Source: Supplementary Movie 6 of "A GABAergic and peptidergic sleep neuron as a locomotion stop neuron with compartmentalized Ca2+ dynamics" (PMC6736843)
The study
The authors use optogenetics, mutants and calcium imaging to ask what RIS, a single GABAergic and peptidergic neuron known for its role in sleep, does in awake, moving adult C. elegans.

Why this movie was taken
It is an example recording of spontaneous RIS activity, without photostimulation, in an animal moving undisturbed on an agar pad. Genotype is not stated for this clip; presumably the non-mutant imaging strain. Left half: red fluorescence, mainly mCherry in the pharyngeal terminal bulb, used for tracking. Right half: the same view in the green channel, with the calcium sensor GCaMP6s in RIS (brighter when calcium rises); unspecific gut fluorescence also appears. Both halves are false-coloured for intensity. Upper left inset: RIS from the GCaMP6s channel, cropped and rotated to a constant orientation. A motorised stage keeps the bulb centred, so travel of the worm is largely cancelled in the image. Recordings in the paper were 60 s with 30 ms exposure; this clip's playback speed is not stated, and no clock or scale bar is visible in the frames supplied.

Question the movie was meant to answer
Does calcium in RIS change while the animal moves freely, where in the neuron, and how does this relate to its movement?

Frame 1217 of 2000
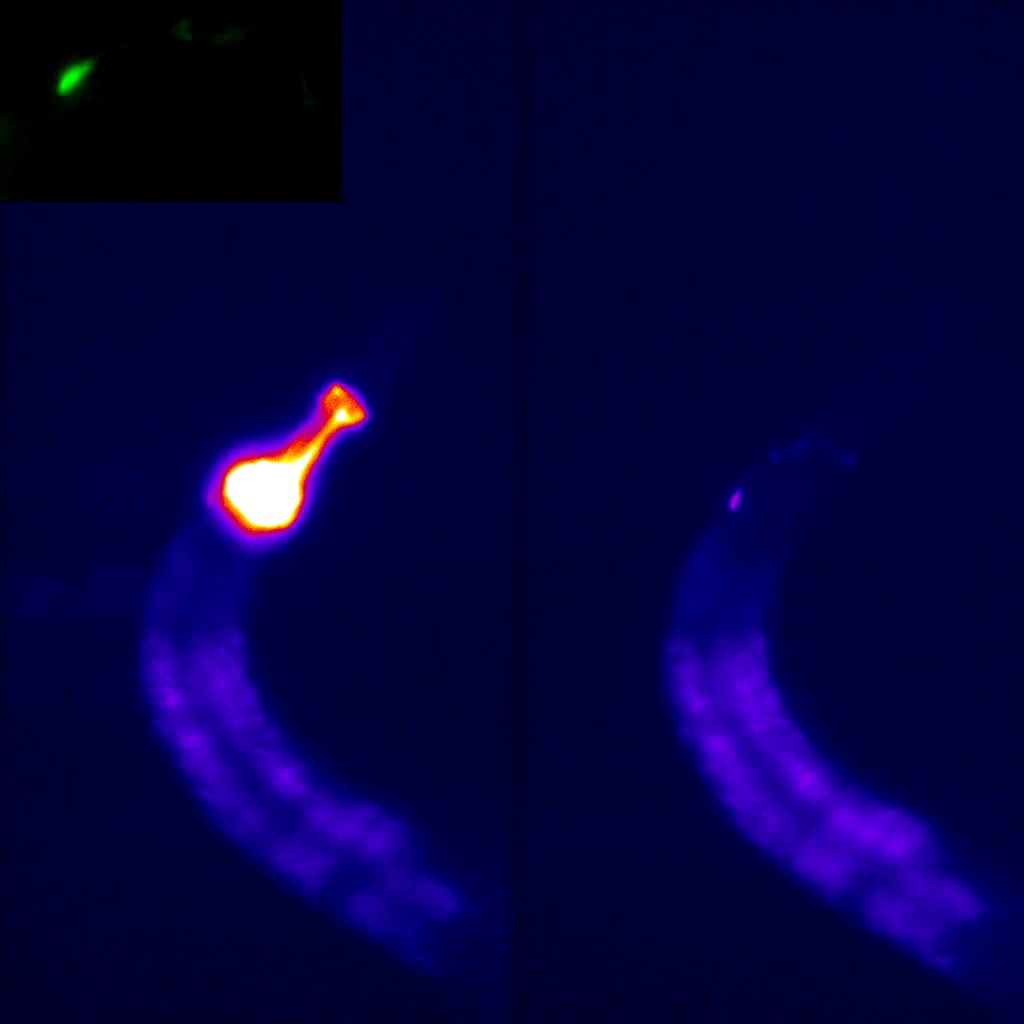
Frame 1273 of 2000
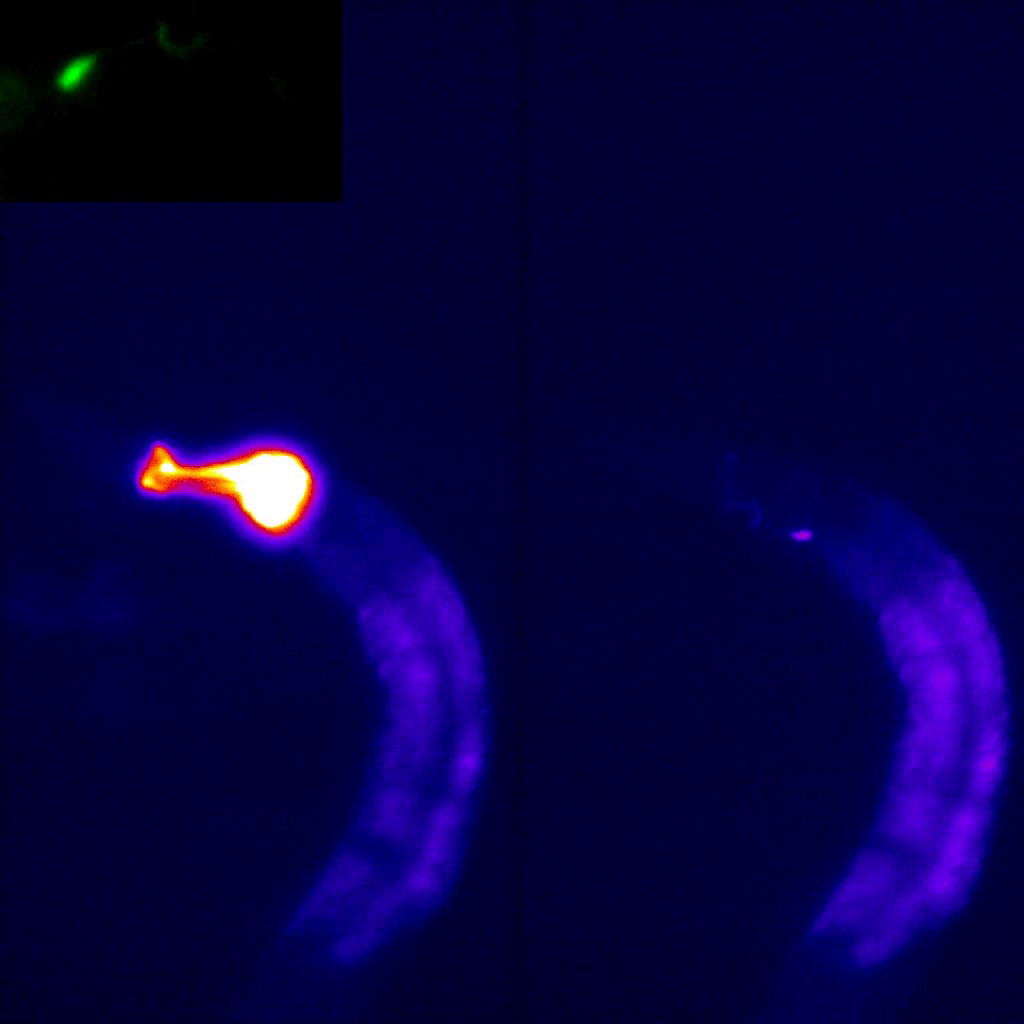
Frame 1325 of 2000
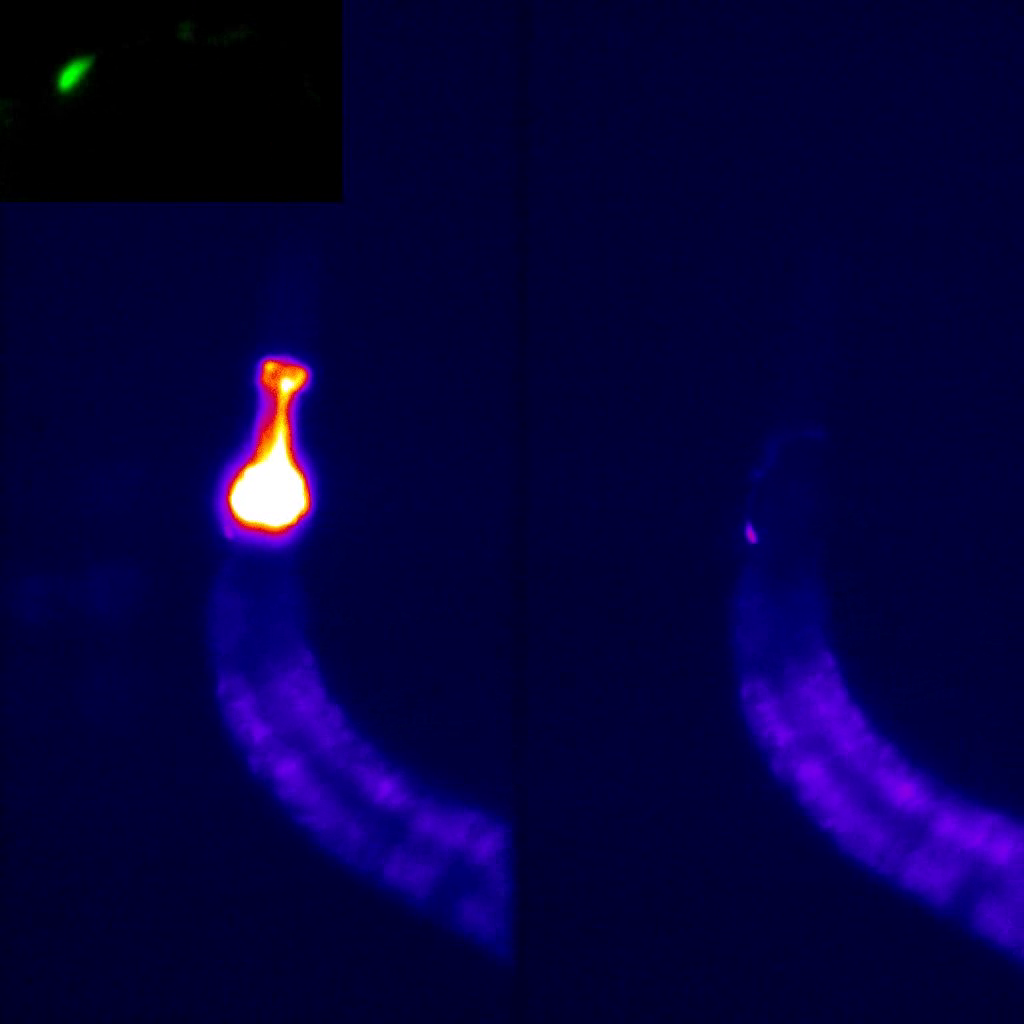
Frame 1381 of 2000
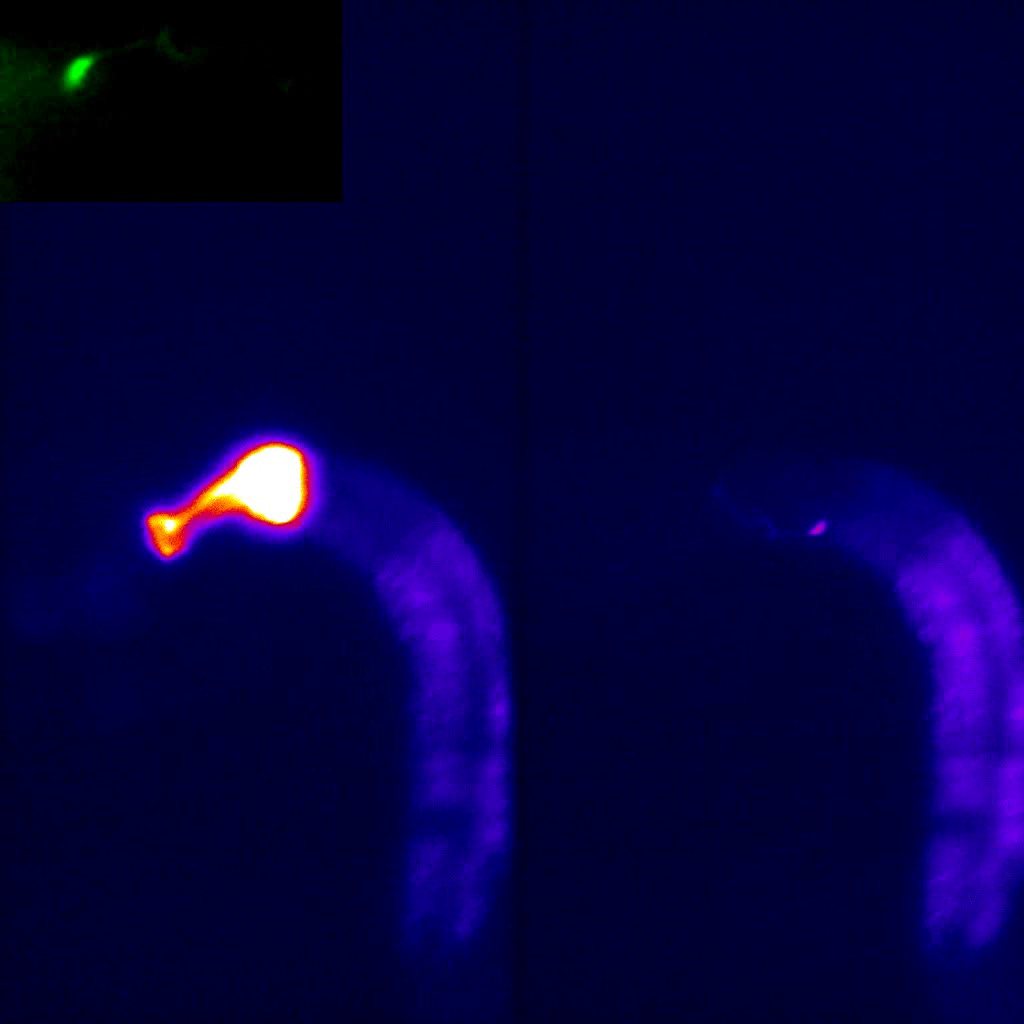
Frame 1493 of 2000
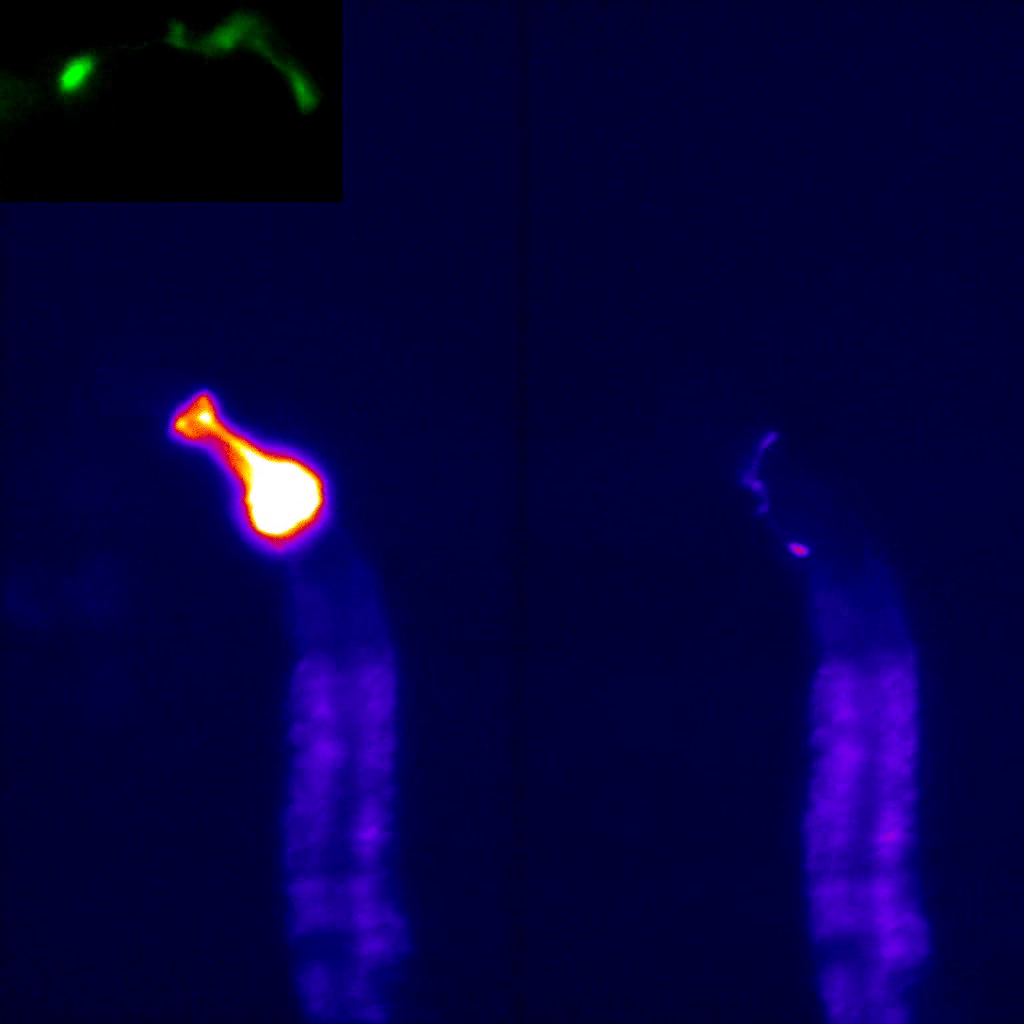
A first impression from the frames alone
Two stops about a second apart in nearly the same posture: the first does not recruit the RIS ring process, the second does strongly. Frames 1426 and 1483 have closely matching head, neck and gut shape, yet the ring process is faint in the first and bright to its tip in the second. The notes place a short reversal without ring calcium near 1415 and the large onset near 1451. Focus and bend are therefore poor explanations, so the difference probably lies in circuit state. The first stop may use a reversal route that bypasses RIS, may prime RIS, or the second may be a different kind of stop (interrupted re-acceleration). It is a natural matched control within one animal.

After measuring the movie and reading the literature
A brief reversal without the worm's stop neuron
In one crawling worm that backed up twice within about two seconds, the "stop" neuron RIS showed no detectable nerve-ring calcium rise in the first, short reversal but lit up strongly just before the second, longer one, and the source paper's own graph already shows this.

RIS is a single neuron that helps put worms to sleep and, in this paper, briefly stops them when awake. The first reader saw two successive interruptions in one animal with nearly the same posture, the first with a dark RIS ring process and the second with a bright one. No other animal could be tested and no other neuron was imaged, so what follows is one clear pair and its cause is untested.

The observation holds. In the inset the ring stays near zero from frame 1405 to 1445, then rises from 1449 to a peak near 1469. Body outlines overlap by 0.93 at frames 1421 and 1481, though by 0.70 near the cited frames. The soma brightens slightly in the second event, but the ring changes more than tenfold, so focus and bend are poor explanations.

Movie 7 is the same recording at half the frame rate, with the authors' velocity arrow (ring traces correlate at 0.978). It is a check, not a replicate. The first reversal reached -165 um/s and about 78 um; after a forward step at up to +115 um/s, the second reached -222 um/s and about 264 um. Ring signal was 29.0 in the first, against a baseline of 32.0 +/- 6.5, and peaked at 118 in the second. The rise began while the worm was still moving forward but slowing.

"Two stops" is therefore inexact: these are reversals of unequal size, and not a clean matched control. The simplest reading is that a short reversal can occur without a detectable RIS transient. That a route bypassing RIS drove it is inference.

The counts limit the claim. Of five backward epochs, one is cleanly silent. The weaker step at 12.5 s also precedes a large reversal, but its ring signal is slightly raised (41.5 against 37.2) and climbs before the step ends. Four of six ring transients follow no backward movement, which speaks against priming or a fixed delayed response as a rule. Neither is excluded for this pair.

The source paper already shows the event. Fig. 5c plots this recording, with a negative velocity dip and flat ring trace followed by a second dip with a large transient. The Discussion says reversals occasionally occurred without RIS activity and that RIS is not essential for them. RIS ablation reduced long reversals, and RIS calcium is said to determine reversal duration. What is left is the remark that the two came in sequence, once. The finding is real, already plotted, and of low novelty.

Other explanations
1. Focus, bend or tracking artefact (about 3%). For: soma area and signal also rise in the second event; overlap is 0.70 at the cited frames. Against: 0.93 overlap at a nearby pair, ring change more than tenfold, same result in the authors' unclipped extraction.
2. Delayed response to reversal 1 (about 12%). For: transient follows by about 1.35 s. Against: about 0.5 s in the other pair, and 4 of 6 transients follow no backward movement. Not excluded.
3. Priming by reversal 1 (about 10%). For: 2 of 2 large reversals follow a backward step. Against: one of those steps is weak and not strictly silent; 4 of 6 transients need no preceding step; no silent reversal without a follow-up is available for comparison.
4. Contact with debris (about 5%). A red-channel blob lies by the nose at frames 1353-1373, gone by 1377, over 0.8 s before reversal 1. Its identity is unclear and contact at reversal is not seen.
5. RIS activity in reversal 1 too small to see: untested; baseline SD in Movie 7 is 6.5 against a peak rise of about 86.
Rivals 2 and 3 can coexist with the main explanation.

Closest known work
PMC6736843 (source, opened): plots this very event in Fig. 5c and states that some reversals lack RIS activity. Left as new: only the remark that the silent reversal directly precedes an RIS-associated one, n = 1 clean pair.
PMC7053779 (opened, passages): RIS activated at forward/reverse transitions, PVC and RIM as drivers, RIM able to inhibit or activate RIS; mostly larvae and sleep; no double reversals in the passages read.
PMC13187321 (opened, searched for RIS): no relevant passage.
PMC8570696 (abstract opening only, not opened): RIM depolarisation lengthens reversals; no RIS in the excerpt.

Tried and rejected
Midline kymograph for velocity: body leaves the half-frame and tracing fails at some frames, replaced by gut offset and the authors' arrow. Head-angle estimate: noisy, not used. Branch recruitment in reversal 1: suggested by the inset, not above baseline in Movie 7. Movie 7 as replicate: same recording. The 12.5 s pair as a second clean case: ring slightly raised and rising before the step ends. Nose contact with the blob: timing poor, identity unclear. Literature searches on titles and abstracts found nothing closer than the source.

